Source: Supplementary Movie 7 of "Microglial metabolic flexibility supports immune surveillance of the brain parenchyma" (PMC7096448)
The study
The authors use two-photon imaging of mouse brain, in vivo and in acute slices, to ask which nutrients and metabolic pathways microglia use for process movement and for responding to local damage, including when glucose is lowered or removed.

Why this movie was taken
It tests the role of mTOR, a nutrient-sensing kinase, using its inhibitor Torin-1 (10 µM). An acute hippocampal slice from an adult CX3CR1-EGFP/+ mouse, in which microglia express EGFP (shown in white), was kept in glucose-free artificial CSF plus Torin-1 for about 90 min before a focal laser lesion was made at time 0. Single panel, labelled "Torin-1" and "Aglycemia". A red ellipse near the centre probably marks the lesion, but it is not labelled; the lesion itself can autofluoresce. Duration 20 min, 1 min per frame, field about 147 µm wide; no clock or scale bar is seen in the frames supplied. The file opens with a text card and contains repeated frames.

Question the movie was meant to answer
What do the microglia and their processes around a laser lesion do over 20 min without glucose and with mTOR inhibited?

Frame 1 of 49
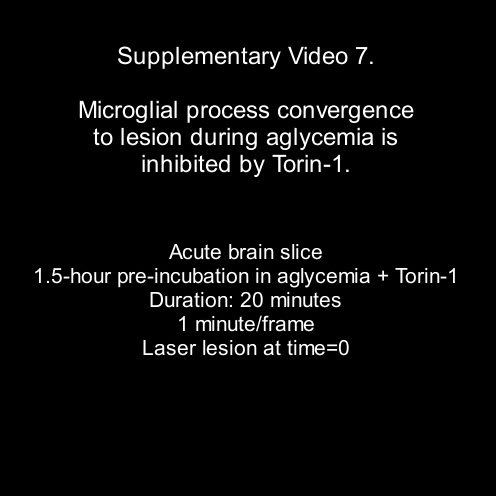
Microglia, the brain's resident immune cells, hold a small soma in place while their fine, actin-driven processes constantly extend and retract through the surrounding tissue. When cells are damaged, leaking ATP and its breakdown product ADP normally act on microglial P2Y12 receptors, and within minutes processes from neighbouring cells grow toward the injury and wrap it, probably shielding healthy tissue. That growth costs ATP for actin turnover, membrane delivery and ion pumping.

Without glucose, microglia must burn something else, such as glutamine-derived carbon in their mitochondria. mTOR senses nutrients and helps set how cells balance growth, autophagy and mitochondrial fuel use, so it could plausibly govern that switch. Torin-1 blocks the kinase in both mTORC1 and mTORC2; because mTORC2 also influences actin, a failed response would not by itself separate an energy shortage from a cytoskeletal or signalling defect.

No cell is visible yet: this frame is a text card, which says the slice spent 1.5 hours in aglycemia plus Torin-1 before the lesion. By then the microglia have probably drawn down their glucose reserves with mTOR inhibited. The card also states the authors' conclusion, that Torin-1 inhibits convergence, which the coming frames must be judged against.

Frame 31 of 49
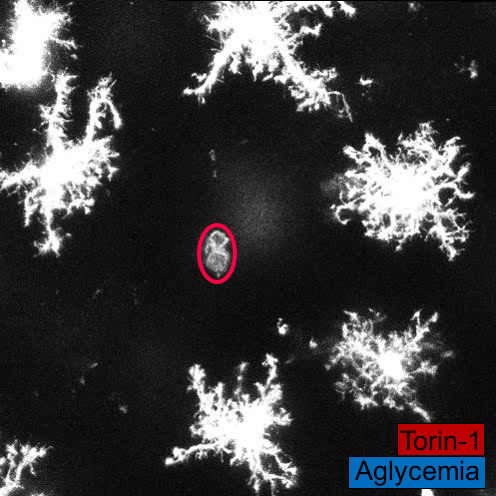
The microglia have kept their branched form through about 90 min without glucose and with mTOR inhibited. Several EGFP-filled cells surround the lesion, each in its own territory with many fine processes, so they have probably retained enough ATP to sustain this architecture, though shape alone does not prove that the processes still move.

No cell has wrapped the damage. The marked site holds a dim, textured signal, more likely lesion autofluorescence than EGFP-filled tips, and a mostly bare zone separates it from the surrounding arbors, which end roughly 25 µm away for the cell below and 30 µm or more for the others. The processes also show no common bias toward it. The small EGFP spots in the gap are probably processes crossing the focal plane or shed fragments.

This is the first tissue frame after the card, which puts the lesion at time zero, so it most likely shows the first minute after damage. Even healthy microglia would not have crossed such a gap yet, so it is a starting point, not evidence of inhibition.

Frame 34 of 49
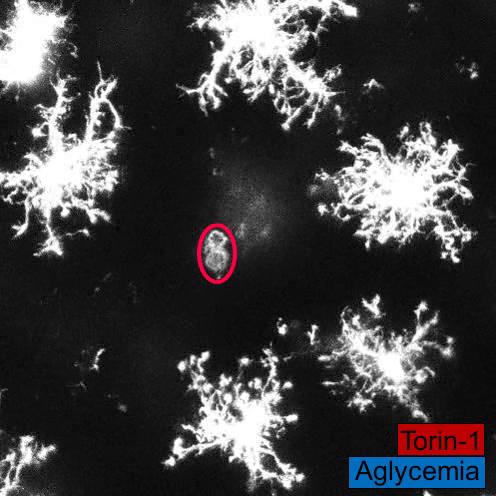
The microglia are still motile after 90 min without glucose and with mTOR inhibited, which settles what their shape alone could not, and most of them are already starting to respond to the lesion. The cell above it has advanced its lesion-facing branches by about 6 µm over roughly 3 min and split them into finer twigs. The cell below and the left-hand cell have each brought their nearest tips about 4 µm closer, while the cell to the right pushes only a few tips toward it. So actin assembly still has enough ATP, probably from mitochondrial fuel or reserves.

The bias is only partial: the left-hand cell also sends a thin filopodium away from the damage. The cell below develops swollen tips on its lesion-facing side, an ending that ATP induces through P2Y12 in other preparations (PMC7769883), though metabolic stress could also cause swelling.

No arbor has reached the lesion. Faint new spots beside it may be tips arriving from another depth, or autofluorescence. Torin-1 has therefore not abolished movement or early orientation; whether convergence is slowed needs the later frames.

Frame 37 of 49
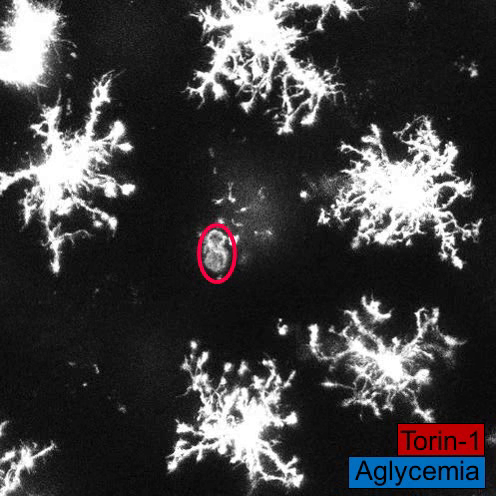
The left-hand microglia is now clearly becoming polarised toward the lesion. It has pushed several lesion-facing processes about 4 to 5 µm in roughly 3 min and tipped them with swollen bulbs, while one branch on its far side shortened. Bulbs forming mainly on the advancing side favour a P2Y12-type response (such bulbs follow ATP in other work, PMC7769883) over general metabolic swelling, so damage sensing and actin-driven extension probably still work without glucose and with mTOR inhibited.

The response is uneven. The cell above gains about 2 µm at its lowest tips and about 3 to 4 µm along its central branches, the cell below brings one branch about 2 µm closer, and the right-hand cell's main front has barely moved.

The faint spots beside the lesion brighten into about ten small bulbs clustered above and to one side of it by about 5 min, then become fewer and turn into thin, branching twigs a minute later. Such quick changes of shape make them more likely processes arriving from another depth than autofluorescence. One touches the marked edge, yet these scattered tips form no wrapping cuff. Convergence has therefore begun but is far from complete; judging inhibition still needs later frames and an uninhibited control.

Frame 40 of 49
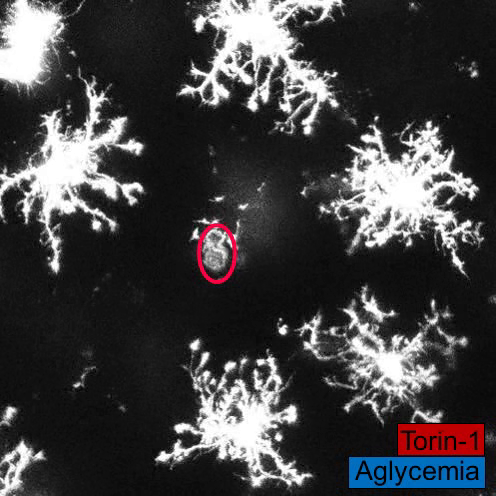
The microglia still extend processes, but the front is weakly coordinated. The left-hand cell's two longest lesion-facing bulbs advance another 3 to 4 µm, nearly all of it before the last minute, and the lower one opens from a bulb into a forked, claw-like tip. Its lowest bulbs stay put while its upper branch sends a filopodium away from the damage. Lesion-facing tips on the cell above, the right-hand cell and the cell below barely gain ground, though the cell below lengthens a branch away from the damage and the lower-right cell pushes one about 2 to 3 µm roughly toward it.

So energy for actin assembly is probably not the sole limit; a weak purine gradient, or impaired mTORC2-dependent steering, could also explain growth that is patchy in direction.

At the lesion, small twigs now touch its upper rim on both sides, while some of those just above have shrunk. They probably belong to processes from another depth, and they form at most a partial fringe, around about a third of the edge, with no surrounding cell's main arbor there yet.

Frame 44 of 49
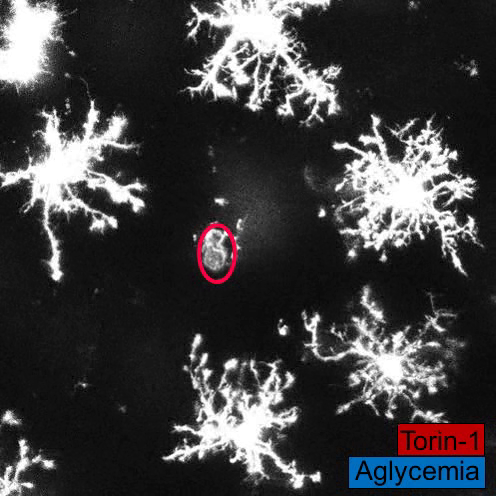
The microglia build their fullest contact with the lesion in this interval and then appear to lose much of it. Over the first 3 min, twigs lengthen along its upper flanks until they border nearly half of its edge; in the last minute they thin, and those just above vanish or condense into one spot. At the same time a curved process that the right-hand cell had sent out, and part of its front, blur and leave an isolated bulb. Blurring suggests that some of these processes left the focal plane, so the loss need not all be retraction.

The surrounding arbors respond unevenly. The cell above holds its lowest bulb at first, then the bulb sharpens into thin, spiky twigs and the process loses about 3 µm of reach in the last minute. The left-hand cell replaces the bulb on its uppermost long lesion-facing process with a filopodium, while its lower claw gains about 2.5 µm, all in the first 2 min. The cell below still creeps one tip about 1.5 µm closer, and the right-hand cell extends another branch above its fading front.

The contacts did not build into a wrap within this plane. Losing bulbs while filopodia persist fits a fading purine signal, or failure to sustain directed growth, better than total energy collapse. Only a comparison slice without Torin-1 could tie this to mTOR.

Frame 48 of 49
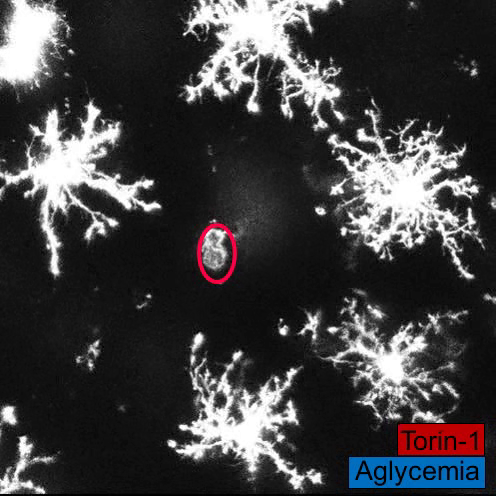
The microglia remain motile near the end of the recording, yet they still fail to gather around the lesion. The left-hand cell concentrates its growth: it extends its lower lesion-facing process by about 4 to 5 µm over these 4 min while withdrawing the upper one, whose filopodium pulls back roughly 10 µm to a blunt stub. The cell above forms bulbs again without gaining ground, while the cell below holds its leading bulb in place and extends a side branch toward its neighbour rather than the damage.

The lower-right cell's hooked process dims along its shaft as its bulbous end becomes spiky, either by retracting or leaving focus. Beside the lesion, nearly all the fringe twigs have gone and no cuff has formed, although a faint spot returns at the upper rim; parts of the right-hand cell's front stay blurred too, so a small change of focus may hide some contacts. The nearest main arbors remain roughly 15 µm from the lesion's edge.

Local growth thus outlasts coordinated convergence, arguing against complete energy failure. This fits the authors' claim of inhibition, but Torin-1's effect cannot be separated from aglycemia without a control, nor mTORC1 from mTORC2.

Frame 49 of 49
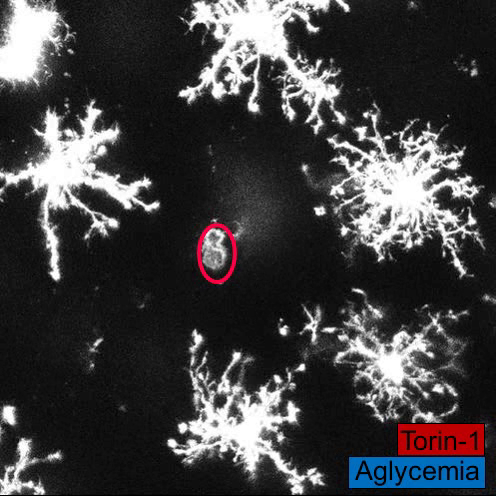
The microglia end the recording still remodelling their tips minute by minute, without turning that activity into a wrap around the lesion. The remaining shaft of the lower-right cell's hooked process shortens by about 5 µm in this one minute, but a diffuse haze still bridges it to the spiky ending, whose twigs lengthen. The ending is therefore probably still connected to a living process lying out of plane, rather than being shed. The cell below turns its side branch's tip into a bulb without gaining ground on the lesion, and the left-hand cell's leading bulbs hold still.

Faint twigs touch the lesion's upper edge and one on its flank grows clearer, as does the right-hand cell's curved process where it had blurred before. That process, at least, had probably slipped out of focus rather than been lost. Still, no cuff has formed.

Over the whole sequence single processes kept growing toward the damage, but the cells did not advance as a group. In the study's companion slice without glucose or Torin-1, processes surround and fill the lesion within about 6 min. The contrast supports the authors' claim, although those microglia began with processes only about 7 µm from the site. Weak fuel supply, impaired mTORC2-dependent steering, a fading purine signal or the longer distance could each contribute.

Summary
Microglia detect damage mainly through purines acting on P2Y12, as known from other work (PMC5783715), and answer by steering actin-driven processes toward it. These cells remained branched and motile after about 90 min without glucose and with mTOR inhibited, so they still had some usable energy. The tissue sequence runs from frame 31, at or just after the lesion, to frame 49, about 18 min at 1 min per frame with no repeated frames.

Within about 3 min (frame 34) the cells above, below and to the left had all brought tips 4 to 6 µm closer, and by 6 min (frame 37) many carried bulbs. Small tips, probably from another depth, appeared beside the lesion from 3 to 5 min, bordered nearly half of its edge by about 11 min (frame 42), and were almost gone by 15 min (frame 46), with a few back at the end. The left-hand cell kept advancing and brought its nearest tips about 16 µm closer in all, 12 µm of it after frame 34; the cell below gained nearly 10 µm, about 5 µm of it after frame 34. The cell above gained 6 to 10 µm in the first 8 min, then its lowest process lost about 6 µm. The right-hand cell made little lasting progress. No wrap formed.

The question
The surrounding microglia keep remodelling, and some grow toward the lesion, but the group does not converge. The nearest main arbors still end about 15 µm from the lesion's edge in frame 49. Frames 34 to 43 show outgrowth and contact; frames 44 to 49 show most contacts leaving the plane and no cuff.

The study's other movies help. In a slice without glucose or Torin-1, processes close on the lesion by about 4 min, and the signal inside it more than doubles by 6 min and nearly triples by 14 min. Here the signal inside the lesion stays flat throughout. With glucose, processes close in as a coordinated ring, still about 6 µm from the edge on average at 14 min, so slowness alone would not mark a failure; what is missing here is the joint advance. This supports the claim that Torin-1 inhibits convergence without glucose. It is one field per condition, however, and the microglia here began 25 to 40 µm away against roughly 7 to 12 µm in those two slices. Distance, a weak purine signal, poor slice health, or impaired mTORC2-dependent steering therefore remain possible, and no slice here has Torin-1 with glucose.

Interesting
The left-hand cell shortens its upper branches by about 8 to 9 µm, and later withdraws one lesion-facing process by about 10 µm, while a lower one keeps lengthening (frames 34–49). It may be recycling membrane and actin into one leading process when supplies are short. I am moderately sure of the change, less of the cause. Volumetric imaging with membrane and F-actin reporters, with and without glucose, would test it.

Bulbous tips form within minutes in several cells. In other work ATP produces them through P2Y12, and cells lacking P2Y12 approach an injury with less bulbous tips (PMC7769883). So damage sensing probably survives Torin-1, and the fault may lie in sustaining or coordinating growth. ATP sensors in microglia, and a local ATP puff with Torin-1 present, would separate these.

Twigs border the lesion and then disappear (frames 40–47). Adhesion or signalling may fail after contact, but another process that blurred in the same minutes came back by frame 49, so movement out of focus is a strong alternative. Z-stacks, and mTORC1-selective inhibition compared with loss of Rictor (mTORC2), would help.

